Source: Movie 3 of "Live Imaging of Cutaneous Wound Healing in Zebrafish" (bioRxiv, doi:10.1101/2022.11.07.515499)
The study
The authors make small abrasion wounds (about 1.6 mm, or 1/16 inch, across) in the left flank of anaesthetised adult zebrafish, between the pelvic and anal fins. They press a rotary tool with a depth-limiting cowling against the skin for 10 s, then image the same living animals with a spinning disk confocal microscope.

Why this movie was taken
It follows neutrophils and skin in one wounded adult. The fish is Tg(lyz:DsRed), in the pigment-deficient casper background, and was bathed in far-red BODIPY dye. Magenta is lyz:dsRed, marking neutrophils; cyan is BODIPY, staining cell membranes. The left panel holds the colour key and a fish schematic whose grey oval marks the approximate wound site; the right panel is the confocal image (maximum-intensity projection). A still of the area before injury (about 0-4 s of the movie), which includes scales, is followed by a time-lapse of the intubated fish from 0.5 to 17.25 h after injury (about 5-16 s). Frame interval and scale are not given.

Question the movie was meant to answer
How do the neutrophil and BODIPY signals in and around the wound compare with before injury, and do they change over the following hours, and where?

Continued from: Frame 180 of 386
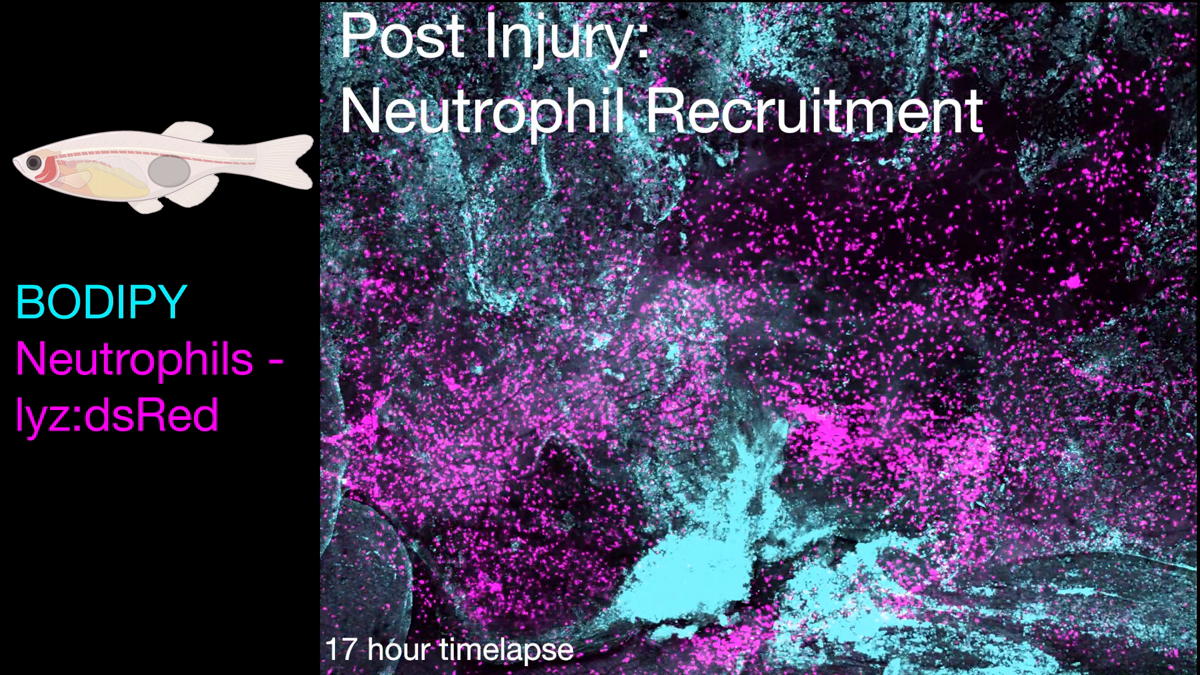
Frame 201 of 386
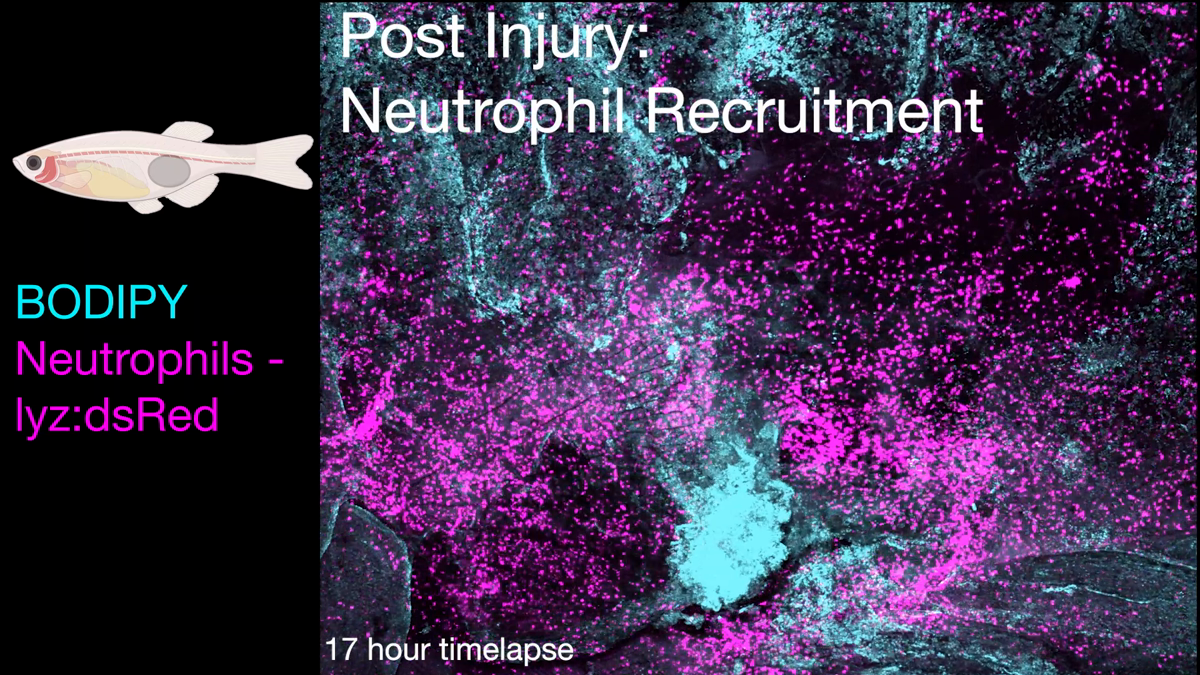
Neutrophils increase across the ventral tissue while the stained material beside their early core gathers into a compact mass. Over roughly 1.3 h, if playback is even, neutrophil signal grows from about 9 to 11% of the field. It more than doubles along the curved tailward track, while the sparsely stained dorsal head-side skin stays level. New arrivals from deeper tissue, vessels or beyond the field therefore probably add to any redistribution, though clearing stain also uncovers some cells.

The core remains the densest group, but its centre separates into distinguishable cells as the cluster widens dorsally and toward the mass. Since the whole core area still gains neutrophils, this is spreading of a growing focus rather than evidence that its attractant is fading.

The BODIPY sheet keeps withdrawing from its headward side, loses its tailward branches and rounds up, and the adjacent scales lose most of their bright patches. This steady, inward change favours a loose sheet of epithelium or mucus contracting or peeling away over simple depth drift. Active cell contraction is possible, but the stain cannot show it. Part of the tissue the sheet vacates is neutrophil-poor, and the main bare patch still has no advancing epithelial edge.

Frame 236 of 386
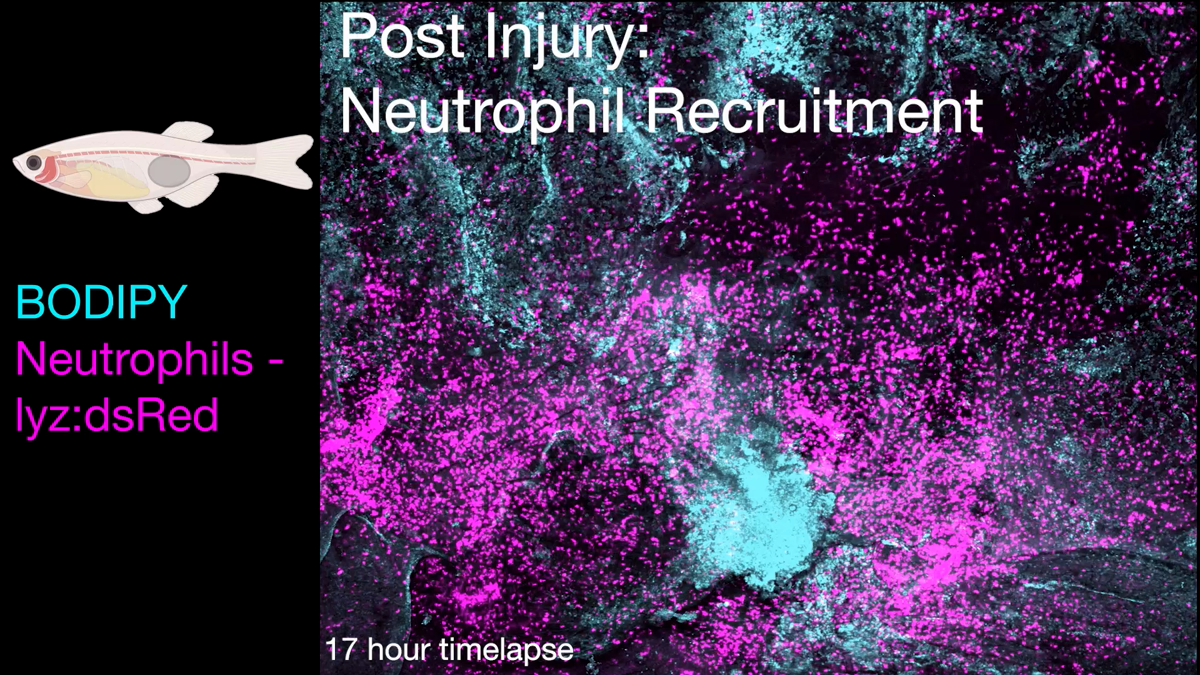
Neutrophils reach their greatest extent so far, spreading from the early core over most of the ventral wound. Over roughly 2.2 h, if playback is even, their signal grows from about 11 to 14% of the field, nearly three times its extent when the time-lapse first became clear. Such a net gain needs cells entering the imaged tissue, not just redistribution, although clearing stain may reveal some. They thicken into a dense mass at the ventral end of the curved tailward track and fill much of the dark zone that had been nearly empty. On the head side they pack more tightly at the anterior edge, and a small knot forms near the scale there. Others begin to collect around the BODIPY-stained mid-flank patch headward of the core. The core itself narrows but is still dense, so new foci are being added rather than simply replacing it. Cell paths remain unseen.

BODIPY returns abruptly to the ventral scales early in the interval, then clears over the following time points. This second cycle corrects my picture of one-way withdrawal. Fresh dye repeatedly reaching the surface, or repeated uptake and shedding by damaged cells, would fit a sudden rise with slow clearance. The compact mass moves tailward and thins on its headward side, so it too is probably loosely held. The bare patch still shows no closing edge.

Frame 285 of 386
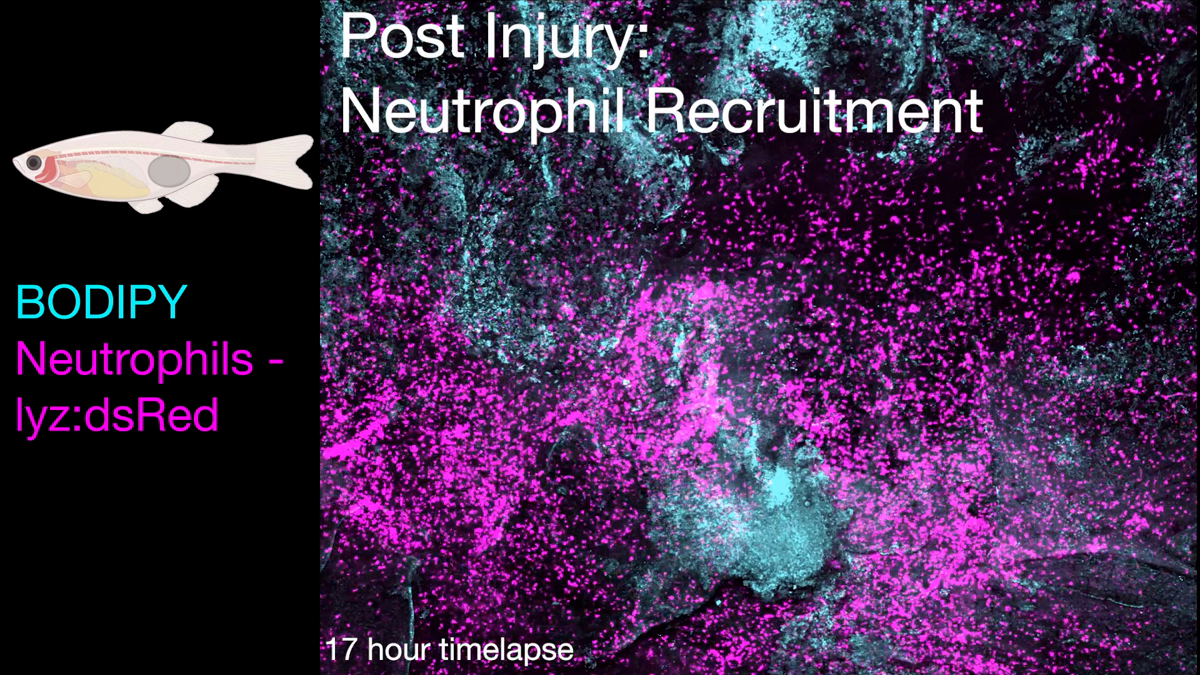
Neutrophils stop increasing overall and move their main mid-flank gathering headward. Over roughly 3 h, if playback is even, their total extent holds near 14% of the field, so local changes now mostly reflect redistribution or balanced arrival and loss. The old core thins, while cells thicken into a column headward of it, along the BODIPY-stained mid-flank patch and down to the stained mass. This is a different site rather than a regathering at the core. The tailward mass loosens into a broader band. On the head side, the anterior streak sharpens midway and then breaks up, the small knot near the scale disperses, and cells spread over the anterior scale as its outline fades. The sparse pocket stays sparse. Local attractants probably rise and fall in several places; cell paths and turnover remain unseen.

The compact BODIPY mass steadily dims and spreads headward, leaving a small bright remnant on its dorsal side. Loose material thinning, flattening or losing dye fits better than continued contraction, and neutrophils become visible through its headward part. The ventral scales brighten briefly once more partway through, far more weakly than before. The bare patch stays dotted with neutrophils and shows no advancing BODIPY edge, though a thin, weakly stained epithelium could escape detection.

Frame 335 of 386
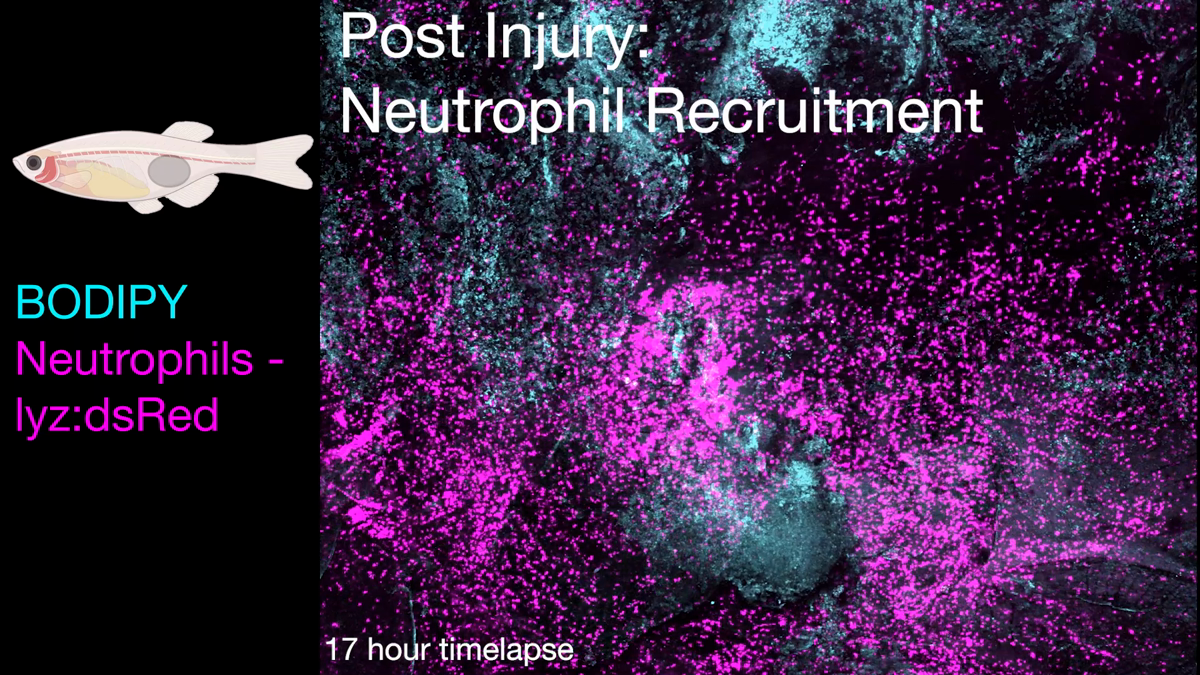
Neutrophils are concentrating at a new focus headward of the old core, about 11 to 14 h after injury if playback is even, so the inflammation is still being reorganised rather than resolving. Over roughly 3 h, the column there thickens and merges into larger clumps, and another dense group builds step by step on its headward side. Together they form an arch around a small BODIPY-bright fragment, while the old core gains nothing and the total neutrophil signal stays almost level. Retained damaged tissue may be renewing a local attractant at the arch, perhaps amplified by the neutrophils, although the fragment's identity is unknown.

Between this focus and the head-side group, the ventral tissue becomes patchily neutrophil-poor, and the anterior streak becomes distinct again. Cells leaving that tissue for either side would explain this, but their paths cannot be followed.

BODIPY grains disappear from around the arch, partly beneath the gathering neutrophils, and the ventral mass and its bright remnant dim. Head-side dorsal stain also declines, but more slowly. Local shedding or thinning probably adds to a general loss of dye or bleaching. The bare patch remains dotted with neutrophils, without a visible closing edge.

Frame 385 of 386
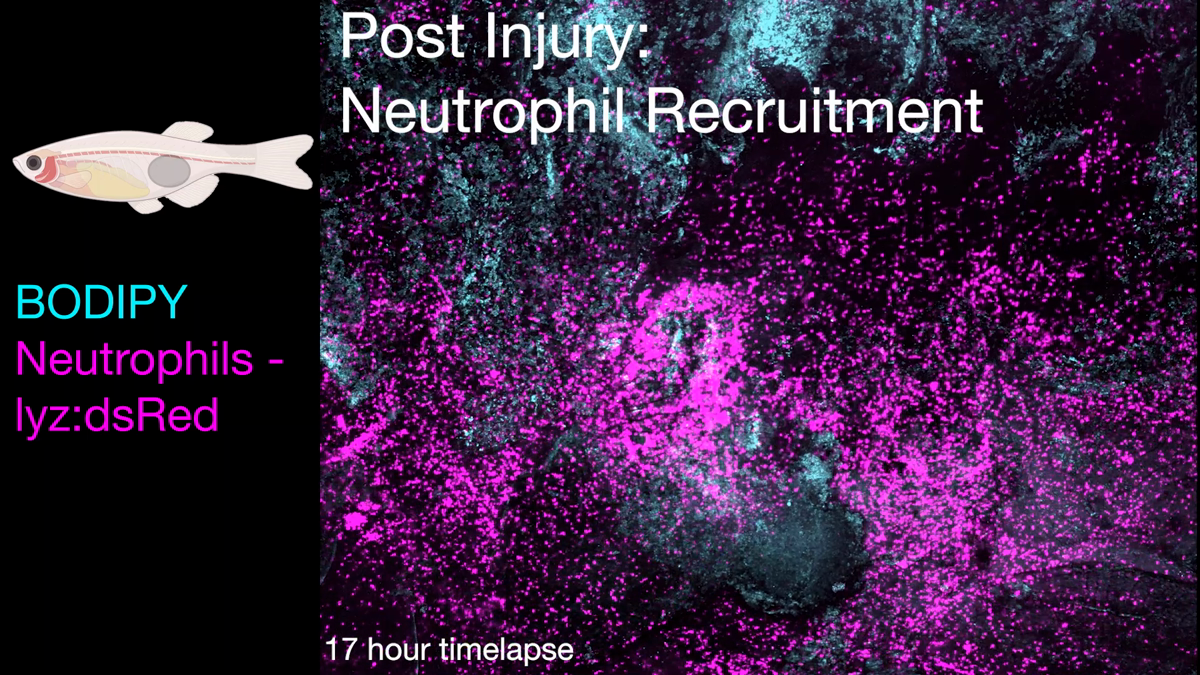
Neutrophils still hold an intense focus headward of the old core as the recording ends about 17 h after injury, so the response has not visibly resolved. Over roughly the last 3 h, if playback is even, their total extent barely falls and the arch persists around its BODIPY-bright fragment. Cells first pack its ventral side, then loosen slightly there, while the tailward limb stays dense. This fits a lasting local attractant, probably from retained damaged tissue, with neutrophils still exchanging around it.

The head-side group thins a little, although a compact knot and streak remain near the anterior edge, and the tailward band stays well populated. Redistribution or death could explain the thinning, since paths and cell fate remain unseen.

The ventral BODIPY mass keeps dimming and shifts slightly tailward. Head-side dorsal stain fades too, but less, so local thinning or shedding probably adds to general dye loss or bleaching. Compared with the uninjured skin, the ordered scale outlines have not returned and neutrophils remain concentrated in local foci. No BODIPY edge crosses the bare patch, but a thin, weakly stained epithelium cannot be excluded.

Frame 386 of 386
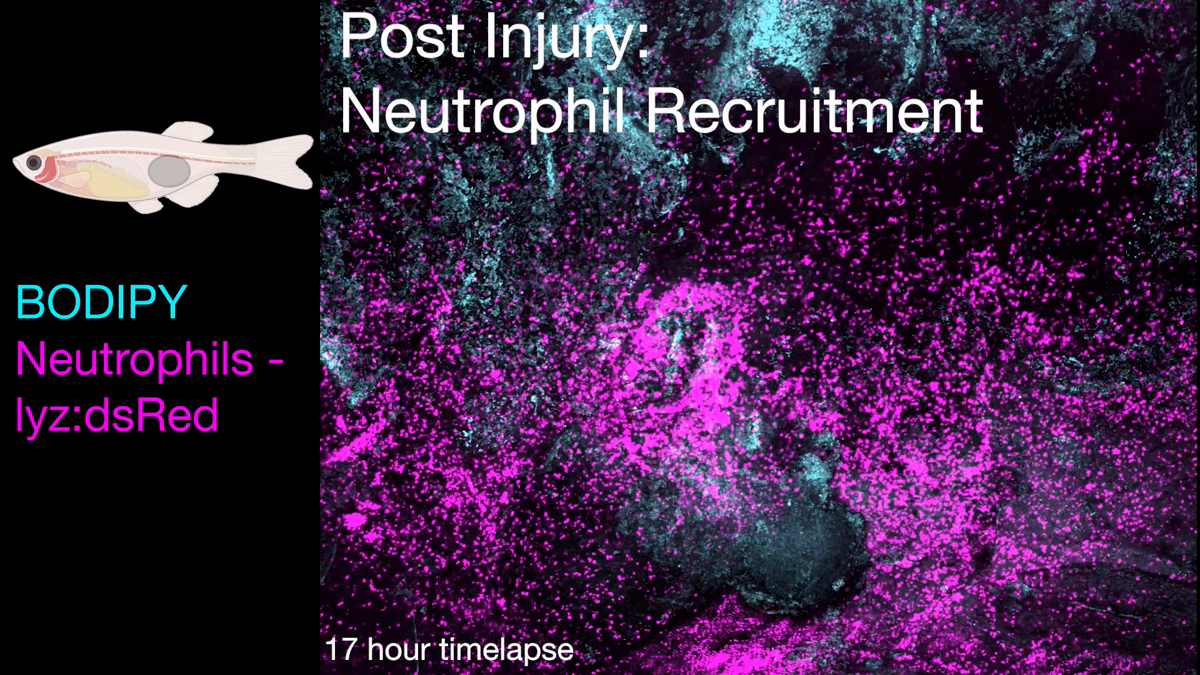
Neutrophils keep their arch around the BODIPY-bright fragment and their broad tailward band, and the bare patch gains no stained edge, so this last single step (about 6 min if time points are evenly spaced) leaves the inflamed, disordered state described above intact. Individual cells shift slightly within these groups, which fits continuing local motility.

The one conspicuous difference is a dense neutrophil patch at the ventral margin, below the fading BODIPY mass, where the signal was much sparser one time point earlier. So many cells could hardly have crawled in over one step. Ventral tissue probably moved into the imaged depth, although no later frame can test this. It should not be counted as a late recruitment wave.

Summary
The flank skin of an adult zebrafish is a thin living epidermis over bony scales, with neutrophils present in the intact tissue. Before injury, BODIPY outlined orderly scales and neutrophils were unevenly spread. Once the time-lapse was clear, about 1.5 to 2 h after abrasion, the covering was ragged, with a BODIPY-poor patch dotted with neutrophils and a dense core at its ventral side. Neutrophil signal then grew from about 5 to 14% of the field by about 8 h and stayed near 13 to 14% to the end. The early core spread and then thinned, a tailward band and head-side groups thickened, and cells collected increasingly around a BODIPY-stained mid-flank patch headward of the core. From about 11 h this became the main focus, an arch that persisted to 17.25 h. Ventral BODIPY surged at about 2.5 to 4 h, partly condensed into a compact mass by about 6 h, surged more weakly twice more, and faded. Local damage cues probably drove the neutrophil changes. No stained epithelial edge visibly closed the patch. Times assume even playback.

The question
The movie answers the neutrophil part well. Before injury they are mostly scattered, with dense ventral patches, and their signal covers about 4% of the field (frame 1). It covers 5% at frame 134, 11% at frame 201 and 14% at frame 236, then plateaus. The dorsal head-side skin stays near 3%, so the rise is regional and not a brighter display. The bare patch gains only modestly; most of the gain is ventral, tailward and mid-flank. The comparison with the still is less exact, because the two views do not line up and abrasion or stain may hide or expose cells. The source of the cells is unseen, and there is one fish without an uninjured time-lapse control.

BODIPY loses the scale outlines, rises in ventral pulses and fades, and head-side dorsal stain also falls by more than half. Re-covering cannot be judged from this dye. In the same study's GFP-skin movie, epithelial edges visibly advance over a similar period, with a gap still open at its end.

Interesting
1. The main neutrophil focus moves. The arch builds gradually while the early core is still dense, then overtakes it at a site about a quarter of the marked wound's length away. I am confident of the relocation, not the cause. Retained dying tissue is one candidate; in larval fin wounds, losing LTB4 signalling reduces late recruitment (PMC8298094). Photoconverting core neutrophils would separate migration from new arrival, and blocking LTB4 would test relay.

2. Ventral BODIPY comes in sudden pulses, with the clearest onsets at about 2.7, 6.4 and 10 h, each followed by slower clearance. Renewed dye exposure or repeated uptake by damaged cells fits this better than epithelial growth. My confidence in the cause is low. A record of water and dye delivery, a death dye and full z-stacks would decide.

3. The bare patch gains no stained edge for 17 h, yet other adult zebrafish skin wounds re-epithelialise at about 250 µm/h without a lag (PMC5927524), fast enough to cross this one within hours. Either the new sheet takes up little dye, or abrasion slows it. Fine dark lines fanning over the head-side tissue look like scale radii, so at least one scale probably remained and may shape where cells move. A keratinocyte membrane reporter with a scale marker would test this.

